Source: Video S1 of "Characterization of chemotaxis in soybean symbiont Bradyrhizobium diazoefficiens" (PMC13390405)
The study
The authors delete the three predicted cheA chemotaxis genes of the soybean symbiont Bradyrhizobium diazoefficiens USDA110, singly and in combination, and compare the strains in soft agar and, by tracking single cells, in liquid. The species has two flagellar systems, one subpolar and one lateral.

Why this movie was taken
It is the wild-type reference for the single-cell tracking; companion movies show cheA deletion strains prepared in the same way. Live cells are stained with SYTO9, a membrane-permeable nucleic acid dye (green), so each green object is a stained cell. They are resuspended in liquid (motility medium in the legend, saline in the methods) and imaged by confocal fluorescence microscopy at 30 °C, at about 17 frames per second. Single panel. The printed clock runs from 00:00 to 00:55, apparently min:s, though this does not fit easily with the stated frame rate and frame count. The bar in the frame reads 20 µm; the legend says 5 µm.

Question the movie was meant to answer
How do individual wild-type cells behave in liquid, in whether they move, how fast, and along what kind of path?

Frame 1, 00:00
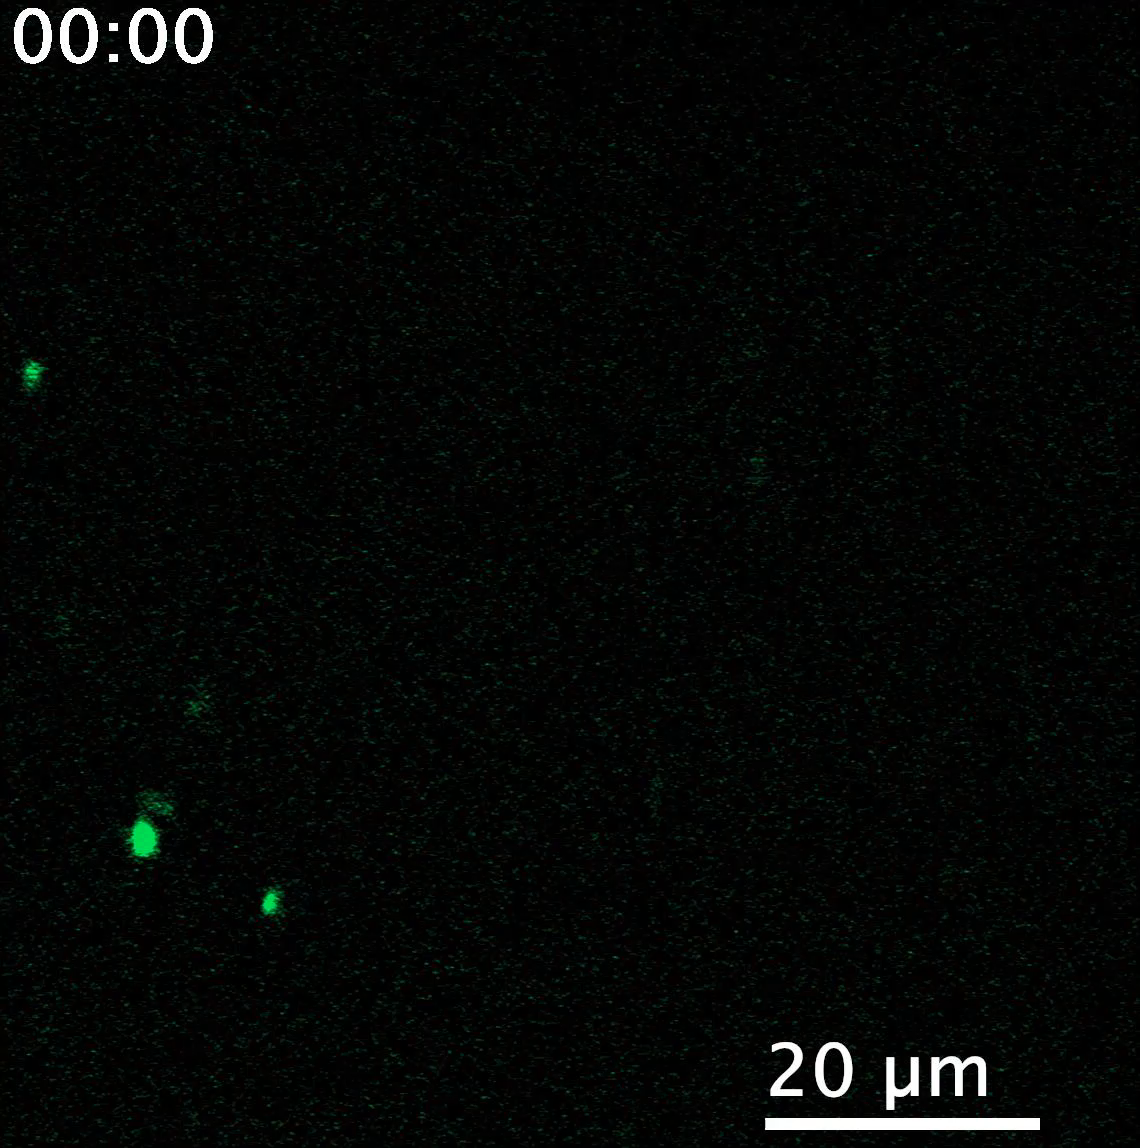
Each SYTO9-stained object is probably a single Bradyrhizobium diazoefficiens cell, a soil rod that swims toward soybean roots by rotating flagella. It has a subpolar and a lateral flagellar system; both are too thin to see here, and the dye marks nucleic acid, so flagellar activity has to be inferred from how the cell body moves. In well-studied bacteria, chemoreceptors control the kinase CheA, which phosphorylates CheY, and CheY-P acts on the motor to change its direction or speed. CheA therefore usually sets how often a swimmer turns, while the motor, driven by ion flow, supplies the thrust. With all three cheA genes intact and no gradient described, these wild-type cells should show baseline swimming: the fraction that move, their speed, and the balance of straight runs and turns.

At this moment the suspension is sparse, with three well-stained cells and a few faint ones that probably lie above or below the optical section. The smaller bright cells measure roughly 1–2 µm by the printed 20 µm bar, plausible for this species, whereas a 5 µm bar would make them implausibly small. The brightest, larger object could be a heavily stained cell, a dividing cell or a pair. One frame cannot separate swimmers from drifting or attached cells.

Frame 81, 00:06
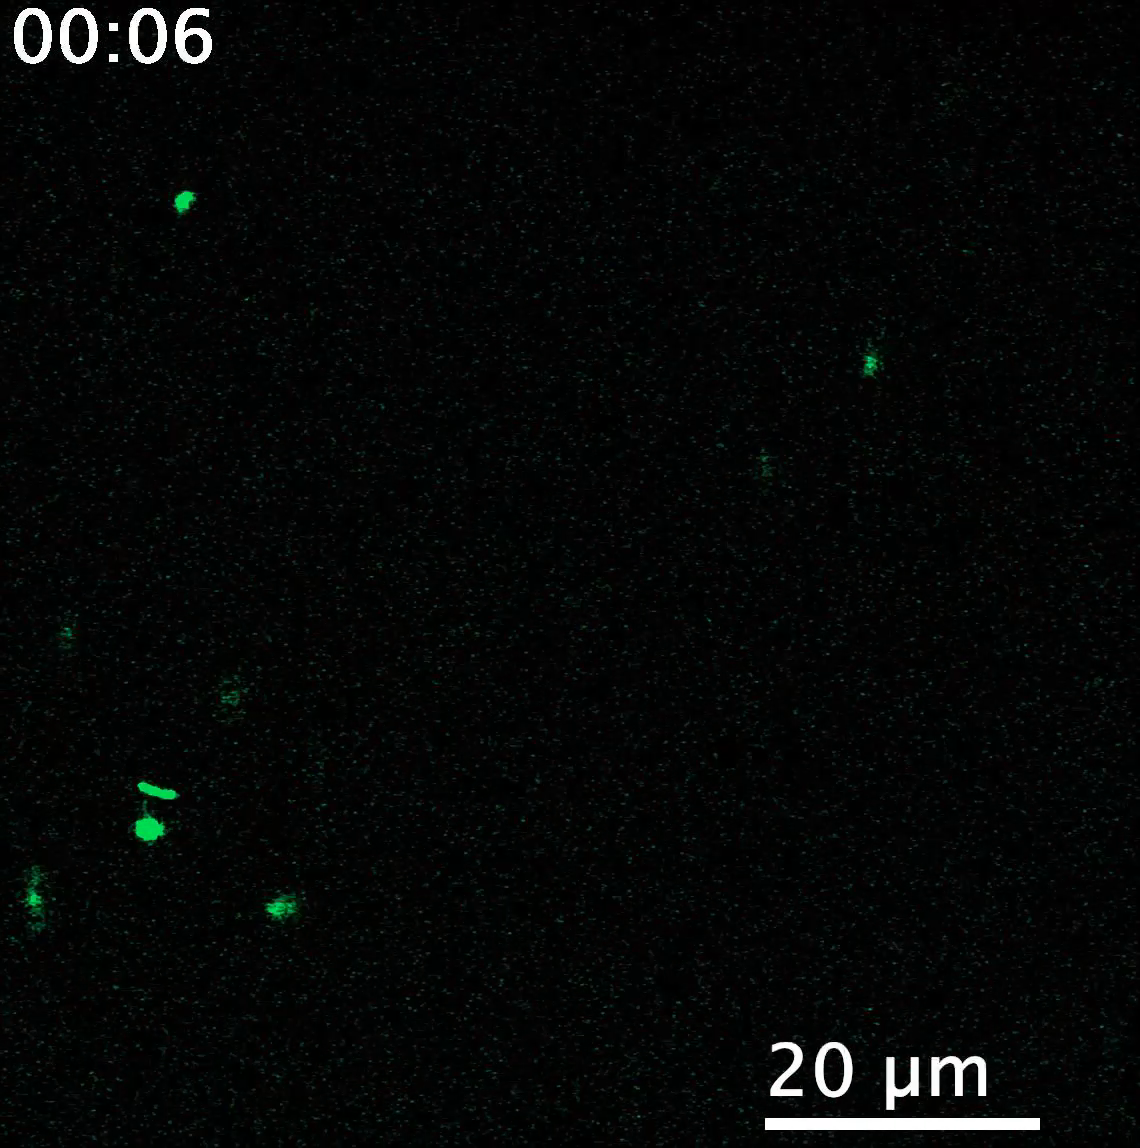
The wild-type suspension splits into two behaviours: some cells swim, probably under flagellar thrust, while others barely travel. The cell first seen far from the cluster leaves through the nearby edge within about half a second. Two others can be followed in small, even steps: one climbs through the middle of the field for about 22 µm, and one enters on the right and crosses about 29 µm toward the lower edge. They move at about 18–19 µm/s by the printed clock, or 25–28 µm/s at the stated frame rate, on gently curving paths without a stop or sharp turn. Other swimmers cross the thin optical section too briefly to follow. A large bright cell near the top glides about 8 µm in two seconds, slower but still well beyond diffusion.

The brightest object and its smaller companion shift only about 1 µm in six seconds, within what Brownian motion would give, while changing apparent shape as if rotating or tilting. They may lack active flagella, be paused or be loosely held at a surface. A cell farther away also holds its place for the last two seconds.

The faint neighbour of the brightest object sharpens into a rod about 3 µm long, supporting the earlier out-of-plane reading and suggesting that the 1–2 µm profiles are partly tilted rods.

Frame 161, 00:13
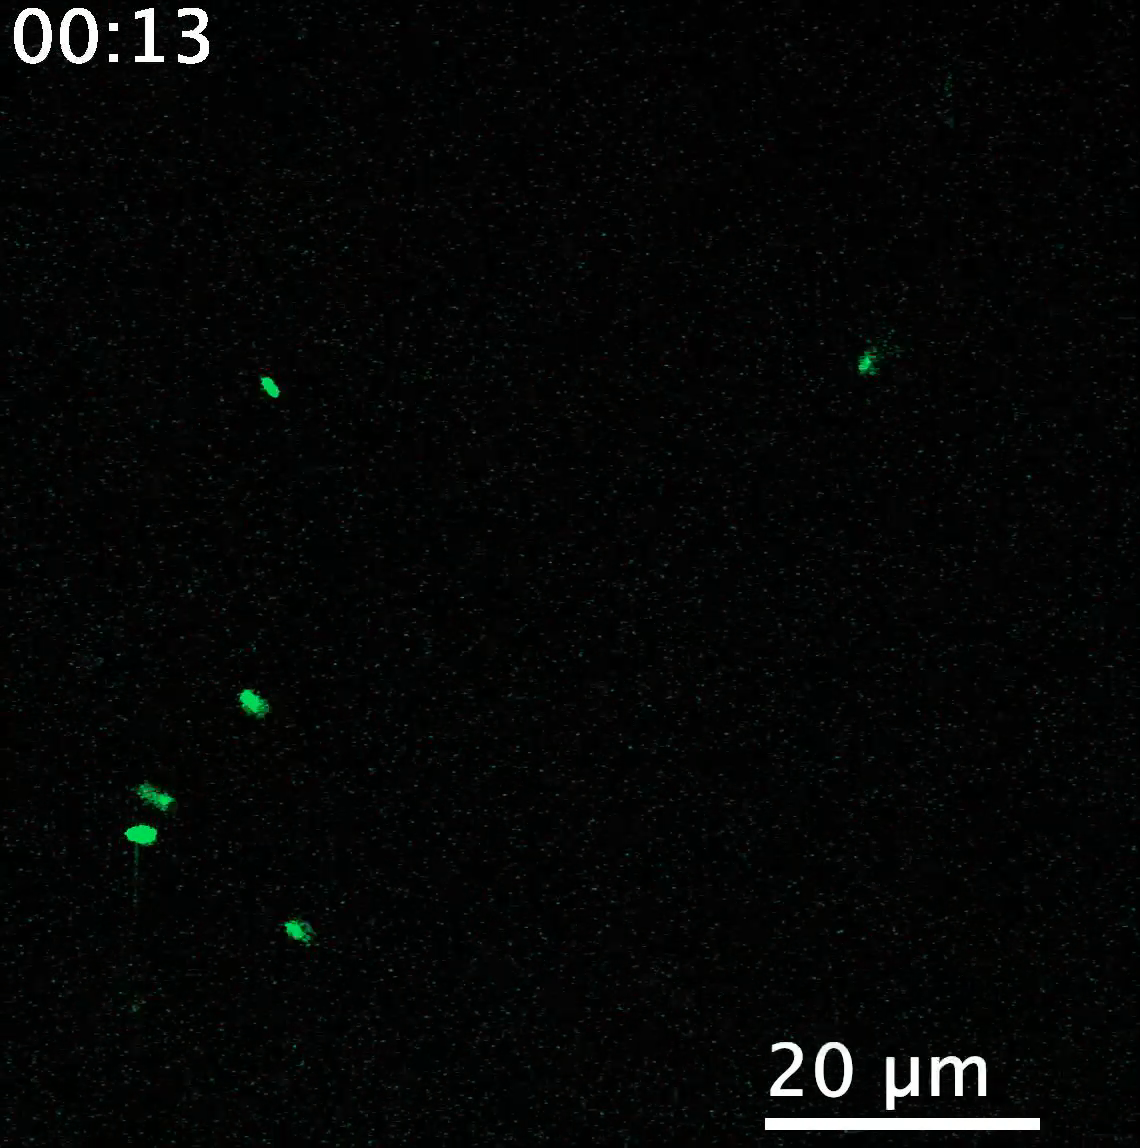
The wild-type suspension keeps its two classes of cell, and they now separate more clearly. Five cells stay within about 0–2 µm of their starting points over seven seconds: the bright pair, two others near it and one far away. Free Brownian motion should carry cells this size only about 2–3 µm in that time, so their small displacement does not by itself show attachment. The 3 µm rod of the bright pair barely turns, however, which suggests that it may be loosely held; idle motors remain possible. Their brightening and dimming fits small movements in depth.

Swimmers cross at nearly every moment. The cell seen near the upper left at 00:06 continues to the left edge, about 22 µm in all at roughly 15 µm/s by the clock (21 µm/s at the stated frame rate), on a smooth, nearly straight path. Another descends about 14 µm along the right edge near 17 µm/s. The newcomer at 00:13 was absent a second earlier; it climbs about 5 µm in half a second, slowing as it goes, which may be a true slowing or a turn into depth. The streak beside the brightest cell keeps one axis as the cell's profile changes, so it is probably a scanning artefact, not a flagellum.

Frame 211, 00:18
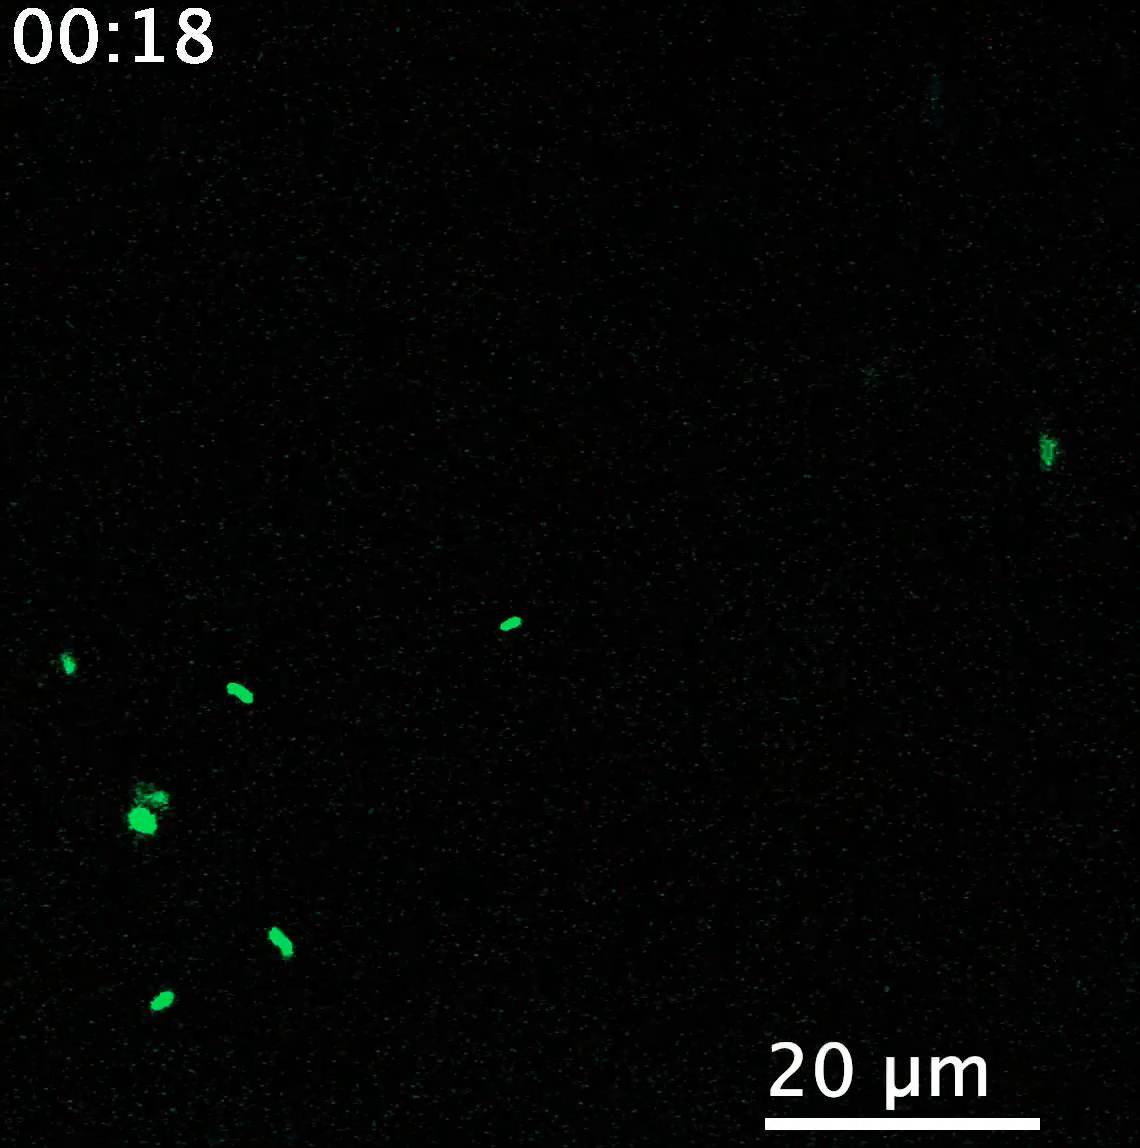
The wild-type population keeps both classes, but the slow one grows. Two cells near the bright pair, barely detectable at 00:13, become clear while staying within about 2 µm laterally; the distant slow cell fades in place. These are probably small shifts in depth, so a cell's appearance alone does not prove that it swam in. The upper neighbour of the pair also keeps nearly the same long axis; a free micrometre-sized rod should reorient within seconds, which favours tethering.

Swimming best explains the cells that come and go in open liquid within about a second. One descends about 16 µm near the right edge at roughly 18 µm/s by the clock (27 µm/s at the stated frame rate). Above the pair, one cell swims about 9 µm down and left on a curved path at about 10 µm/s; a sighting farther along the same curve is probably the same cell, so it slows and bends without a clear sharp turn. The isolated cell at 00:13 vanishes by 00:14, and a sharp rod lies in liquid that was empty just before 00:18. Swimmers thus already differ about twofold in speed.

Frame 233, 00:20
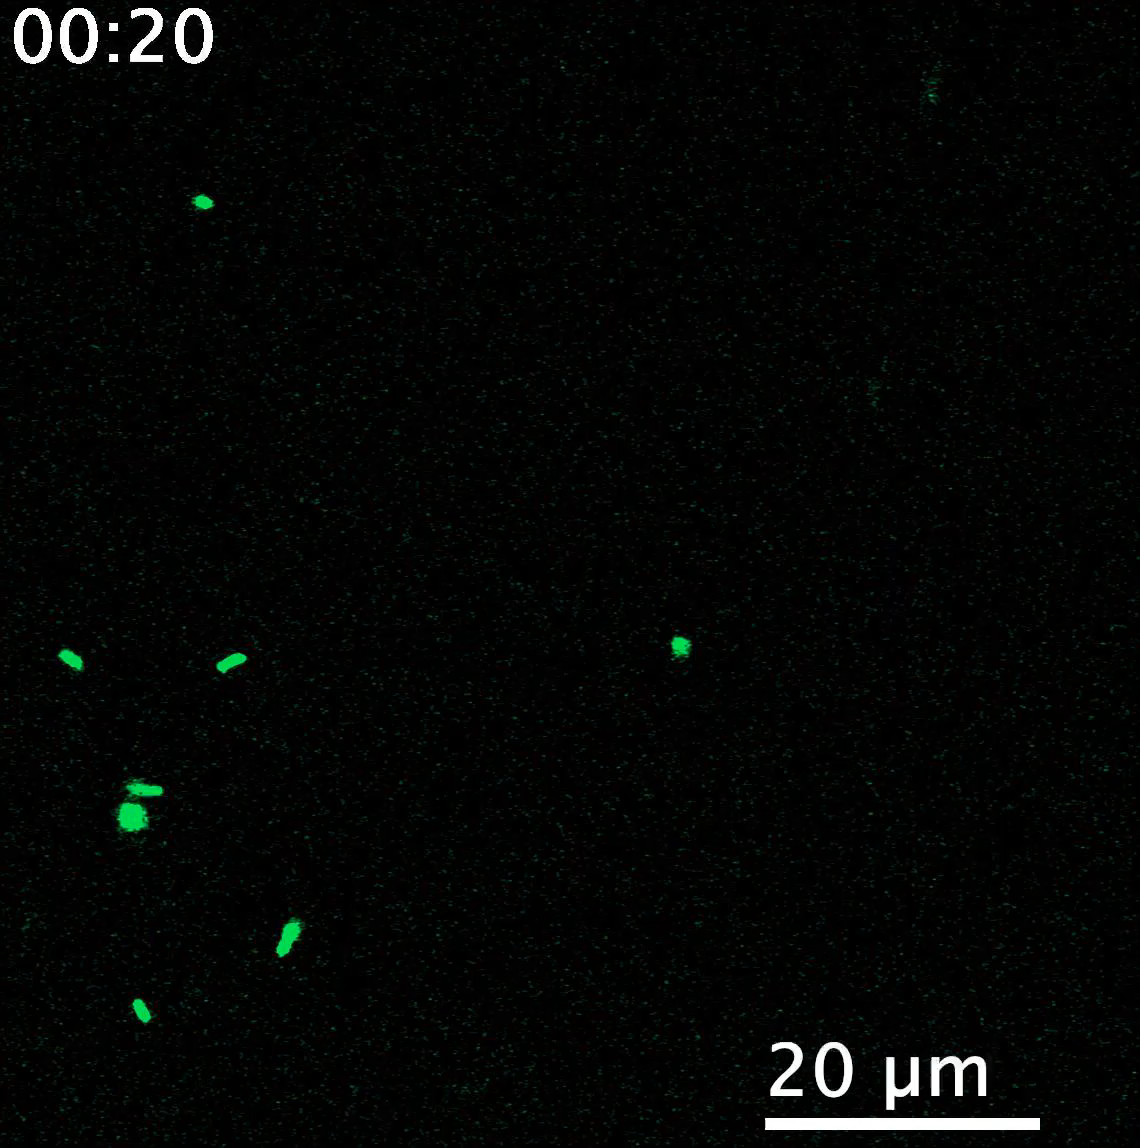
At least one wild-type cell swims a nearly straight run, probably driven by its flagella. The isolated rod to the right of the slow group can be followed as it dims, travels about 12 µm and sharpens again, at roughly 8–9 µm/s by the printed clock. It then barely advances, which could be a pause or motion in depth. The cell near the far edge also moves about 10 µm before fading, apparently bending its path sharply partway. That may be a turn, but one event cannot show CheA control.

The slow cells near the bright pair rotate by about 60–90° and shift up to about 2 µm. They turn in opposite senses and move in different directions, so bulk flow is unlikely; Brownian motion can explain these amounts. This weakens my earlier tethering argument from a fixed axis: many may be free but not actively swimming. The bright object's companion sharpens into a separate rod, confirming two bodies there.

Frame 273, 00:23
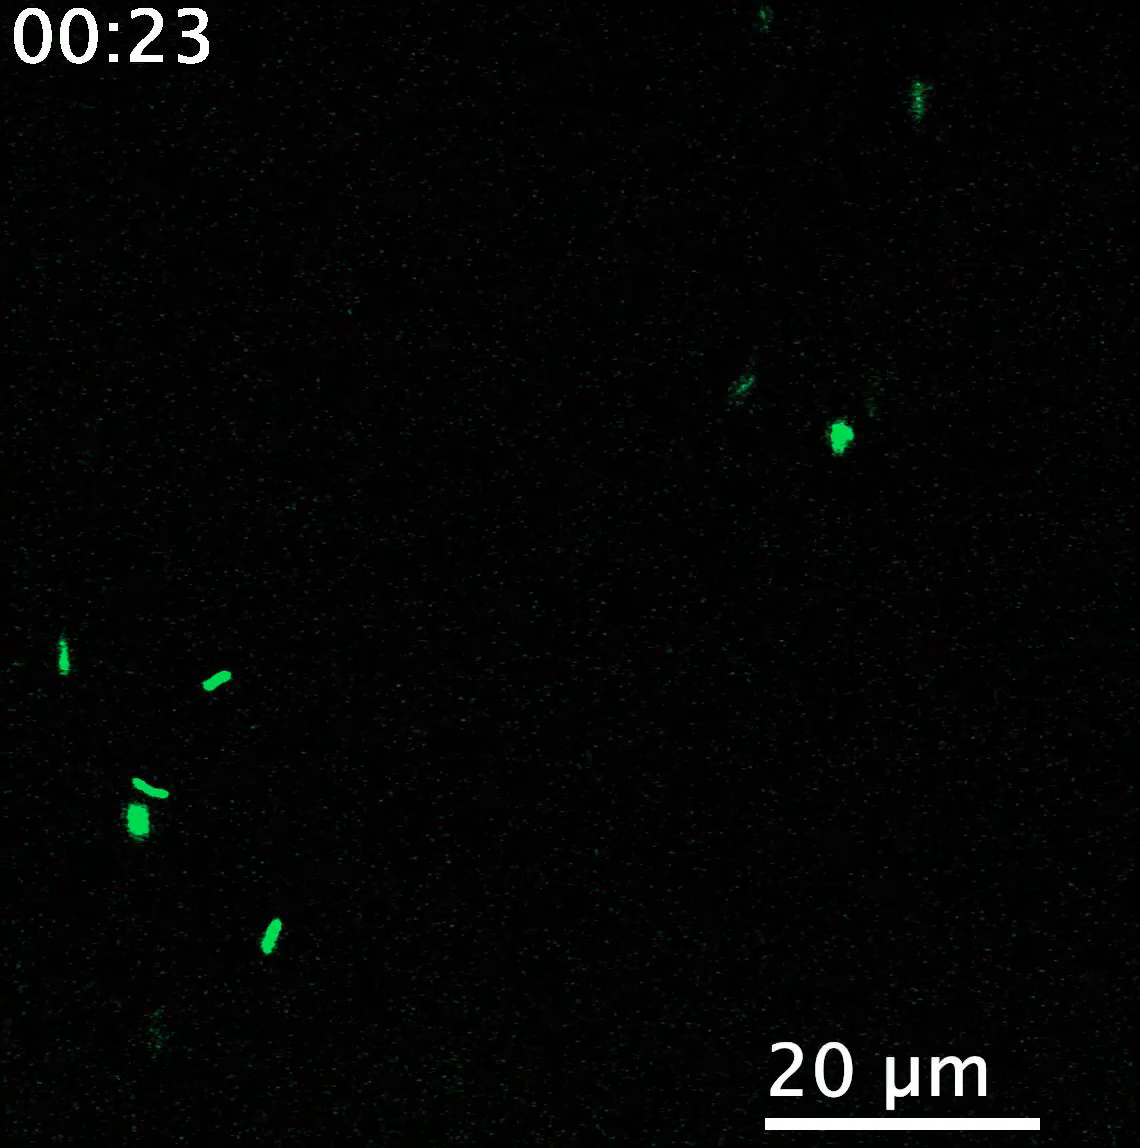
Wild-type swimming at this depth is intermittent. The isolated swimmer is gone within about half a second, so its near-halt at 00:20 was probably a brief pause or a turn into depth. A cell near the left edge then moves about 8 µm up and inward in a little under a second, in uneven steps, at roughly 9 µm/s by the clock; that exceeds Brownian motion, so it probably swims slowly before leaving focus. Near 00:22 another cell crosses about 7 µm downward to the right of the slow group at about 10 µm/s and is lost. For the next second or so no clear swimmer is visible. The bright cell at 00:23 was absent half a second before and probably came in from another depth.

The slow cells still look like passive rods. The leftmost swings back and forth through large angles while shifting under 1 µm, and others drift about 1–2 µm, as Brownian motion allows. The lowest cell dims nearly in place, and faint cells at upper right hold position, so slow cells probably occupy several depths. The bright object and its rod-shaped companion shift together, perhaps loosely linked.

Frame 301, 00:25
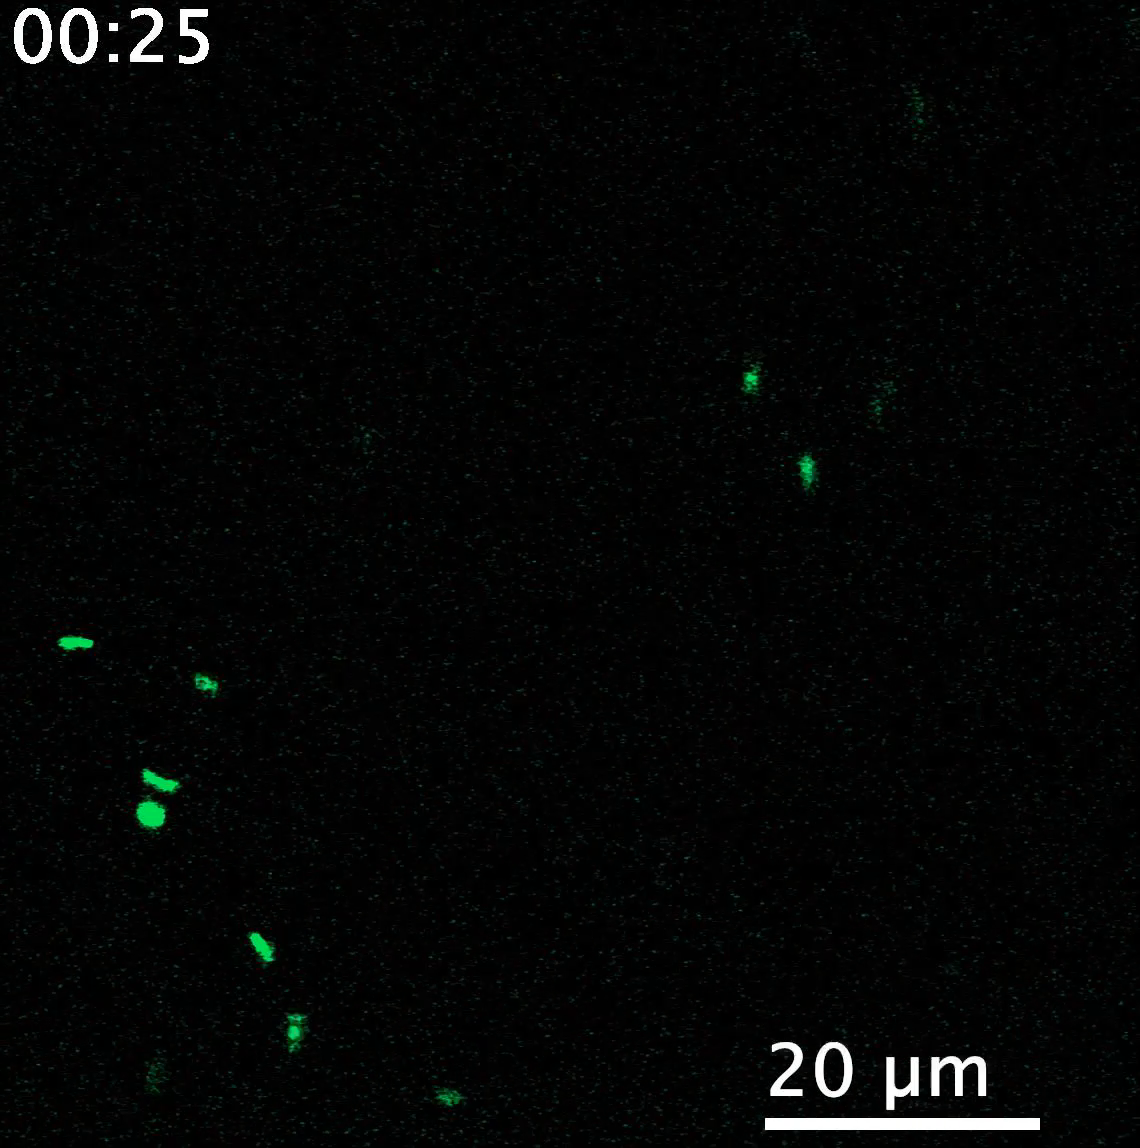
One wild-type cell makes another long, well-sampled run, probably pushed by its flagella. It first appears faintly just right of the upper neighbour of the bright pair, then passes within about 2–3 µm of the slow rod below the pair and continues toward the lower edge. It covers about 24 µm in roughly 1.2 s by the clock, or 20 µm/s (about 29 µm/s at the stated frame rate), about twice the 00:20 run. Its path bends gently but shows no sharp turn or stop; the slow rod it passes only tilts and barely travels, so flow is an unlikely cause.

Other cells appear only briefly in open liquid. The bright 00:23 cell instead fades within about 2 µm and a cell reappears about 3 µm away, so my swimmer reading of it is now doubtful.

The slow cells still look passive: the leftmost swings about 90° in a second, then holds its axis, while its neighbour dims in place, probably leaving focus.

